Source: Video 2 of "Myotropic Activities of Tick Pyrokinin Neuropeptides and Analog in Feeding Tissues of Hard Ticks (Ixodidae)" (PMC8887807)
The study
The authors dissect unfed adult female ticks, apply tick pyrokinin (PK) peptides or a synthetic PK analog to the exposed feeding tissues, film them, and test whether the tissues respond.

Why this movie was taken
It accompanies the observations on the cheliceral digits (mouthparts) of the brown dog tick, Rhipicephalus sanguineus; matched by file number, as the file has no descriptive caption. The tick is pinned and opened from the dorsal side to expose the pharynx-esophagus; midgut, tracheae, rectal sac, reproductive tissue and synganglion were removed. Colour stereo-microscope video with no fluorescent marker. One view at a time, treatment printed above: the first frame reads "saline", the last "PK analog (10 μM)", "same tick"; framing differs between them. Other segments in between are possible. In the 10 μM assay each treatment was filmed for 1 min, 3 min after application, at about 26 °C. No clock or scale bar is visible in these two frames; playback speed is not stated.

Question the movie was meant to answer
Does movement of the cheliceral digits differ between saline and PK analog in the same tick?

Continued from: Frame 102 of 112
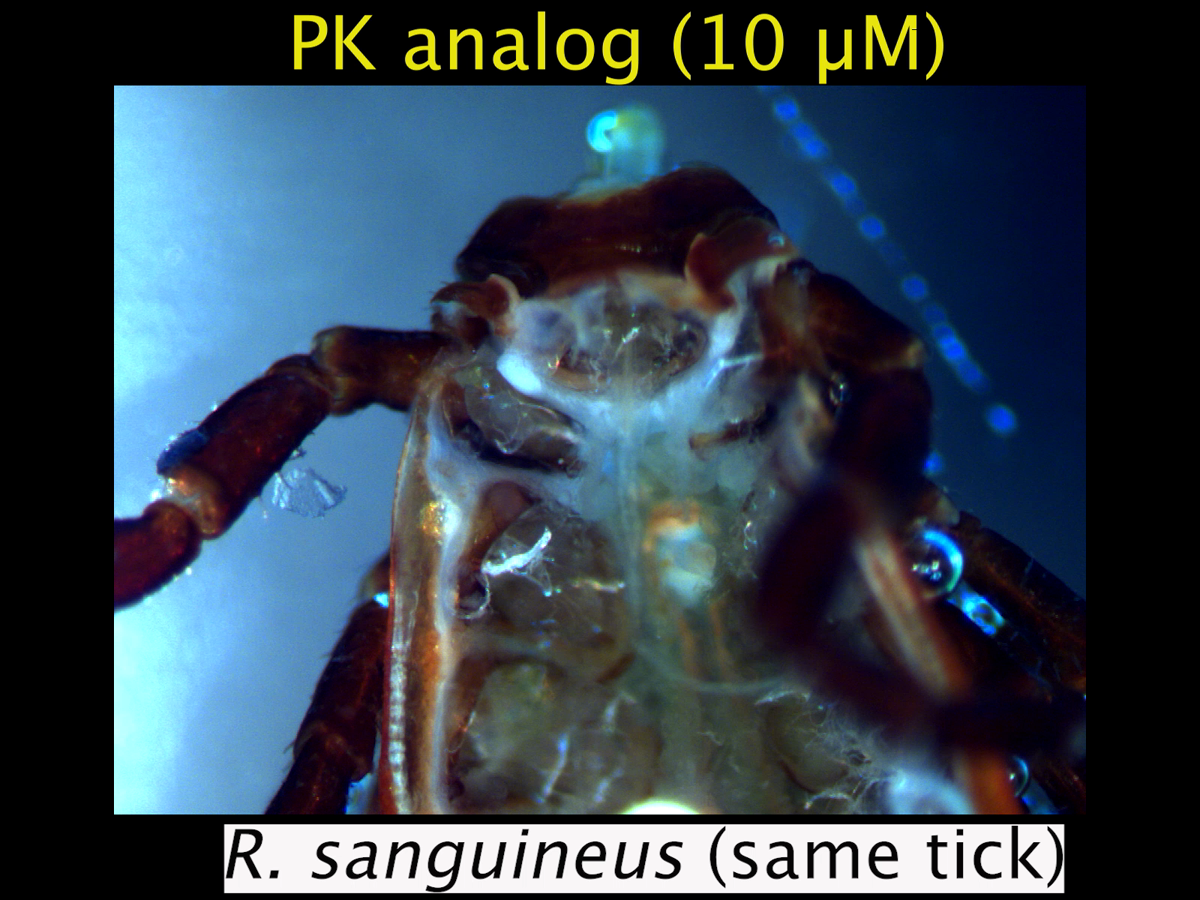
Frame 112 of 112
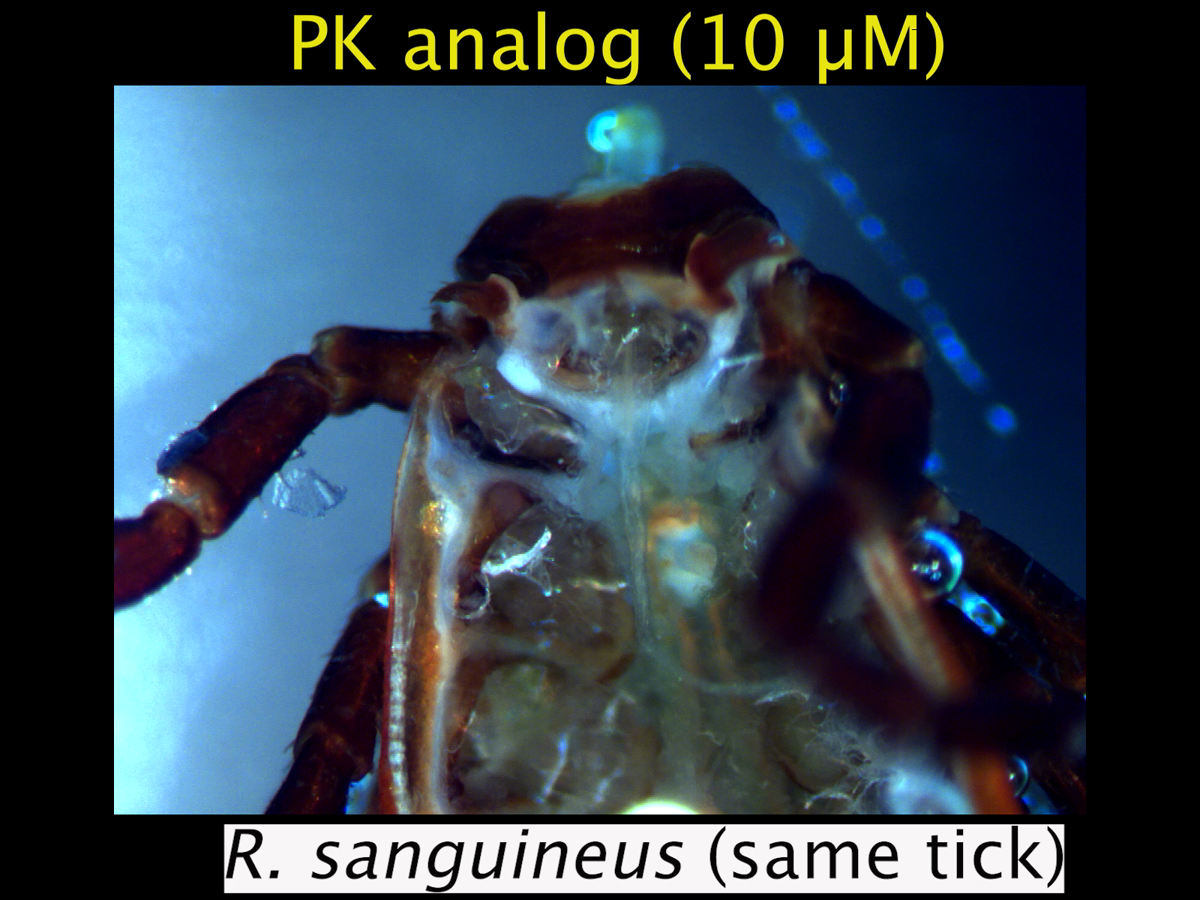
The esophagus goes on pulsing in the PK analog, but its rhythm becomes less even. The pulse in progress at frame 102 has relaxed by frame 105. A barely detectable shift at frame 107 falls where the next pulse was due, and a full pulse then comes at frame 110, the largest in this view, about a third of the tube's width toward the rear. The tube is back at rest, crisp and nearer the whitish body, from frame 111 to the end.

A weak pulse followed by a strong one could mean that the local pacing faltered, with muscle or surviving nerve endings recruited only partly at first; this is a guess. During the strong pulse, the tissue inside the opened capitulum flicks as well, which again points to the pharynx moving with the tube, although the tube could also tug on that tissue. The tracheal stubs and whitish body stay still, so local muscle remains the best explanation. No clock is visible, so the rhythm cannot be given as a rate.

The legs hold their posture, so the visible response looks confined to the foregut. The blurred mouthparts show no displacement, and the digits were out of view in saline, so this movie cannot settle whether the analog moves them.

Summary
A tick feeds with toothed cheliceral digits that cut skin, worked by muscles in the cheliceral bases, and with a pharynx whose dilator muscles draw in blood and, on relaxing, squeeze it into the esophagus [PMC6957509]. The synganglion normally drives these muscles. Because it was removed, any response to the PK analog should arise in the periphery, probably through G-protein-coupled receptors on muscle or surviving nerve endings.

In saline (frames 1 to 53), the tissue behind the capitulum and the leg-base muscles stayed still, and the presumed esophagus made no contraction, only one slow sway of less than a tenth of its width near frame 14. In the 10 μM analog (frames 74 to 112, 3 min after application by the title card), the esophagus pulsed. It was deflected at the start, then jerked away from the whitish midline body at frames 81, 86, 92, 97, 102 and 110, with a barely detectable shift at 107. Pulses came five or six frames apart until the last, and grew from about a sixth to a third of the tube's width. Each was fast out and slower back, larger toward the rear, without evident narrowing or a resolved travelling wave. Tracheal stubs, body wall and legs did not move with the pulses, so muscle contraction is far likelier than fluid flow or drift. The legs held a new posture, which handling could explain. No clock is visible, so no rate can be given.

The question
For the cheliceral digits, the movie does not answer the question. In saline the mouthparts are cut off by the edge of the view, so the digits have no visible baseline. In the analog the mouthparts are in view but blurred, individual digits cannot be resolved, and the outline shows no displacement in any frame. This is not evidence that the digits failed to respond.

What the view does show is the pharynx-esophagus, and there the difference is clear: no contractions in 53 saline frames, six full pulses in 39 analog frames of the same tick. A companion movie labels the digits of this species, so this one probably documents the foregut instead. The result fits a peripheral, muscle-activating action of the analog, in line with the group's report of pyrokinin activity on feeding tissues of this species [PMC9272880]. It is one tick, with saline always first and no washout. A comparable tube in the companion Ixodes scapularis movie jerks intermittently in saline, so contraction alone does not prove peptide action.

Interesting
1. The esophagus pulsed rhythmically in the analog without the synganglion. A local pacemaker in foregut muscle, surviving nerve endings, or a pumping pharynx tugging the tube could set the rhythm; faint flicks of the tissue inside the capitulum during pulses favour the pharynx. Confidence is high that the pulses are real, moderate that the analog caused them, low on their source. Time-stamped filming with an inactive analog, washout, calcium-free saline and blocked nerve activity would test it.

2. The leg muscles did not twitch while the tube pulsed. Receptors may be sparse in leg muscle, or leg muscle may be too damaged to contract. In unfed females of this species receptor transcript is highest in the synganglion [PMC9272880], which was removed here, so even low receptor levels in the foregut might suffice. Confidence is low, because the posture changed off camera. Receptor mapping, filming through the solution change and stimulating leg muscle afterward would separate these.

3. The esophagus overlay the whitish midline body in saline, lay beside it in the analog, and swung there while the body stayed still, so the two are probably unattached. The body may be a genital remnant rather than neural tissue. Confidence is high that they are unattached, low on identity. Nuclear and neuronal staining would show which.

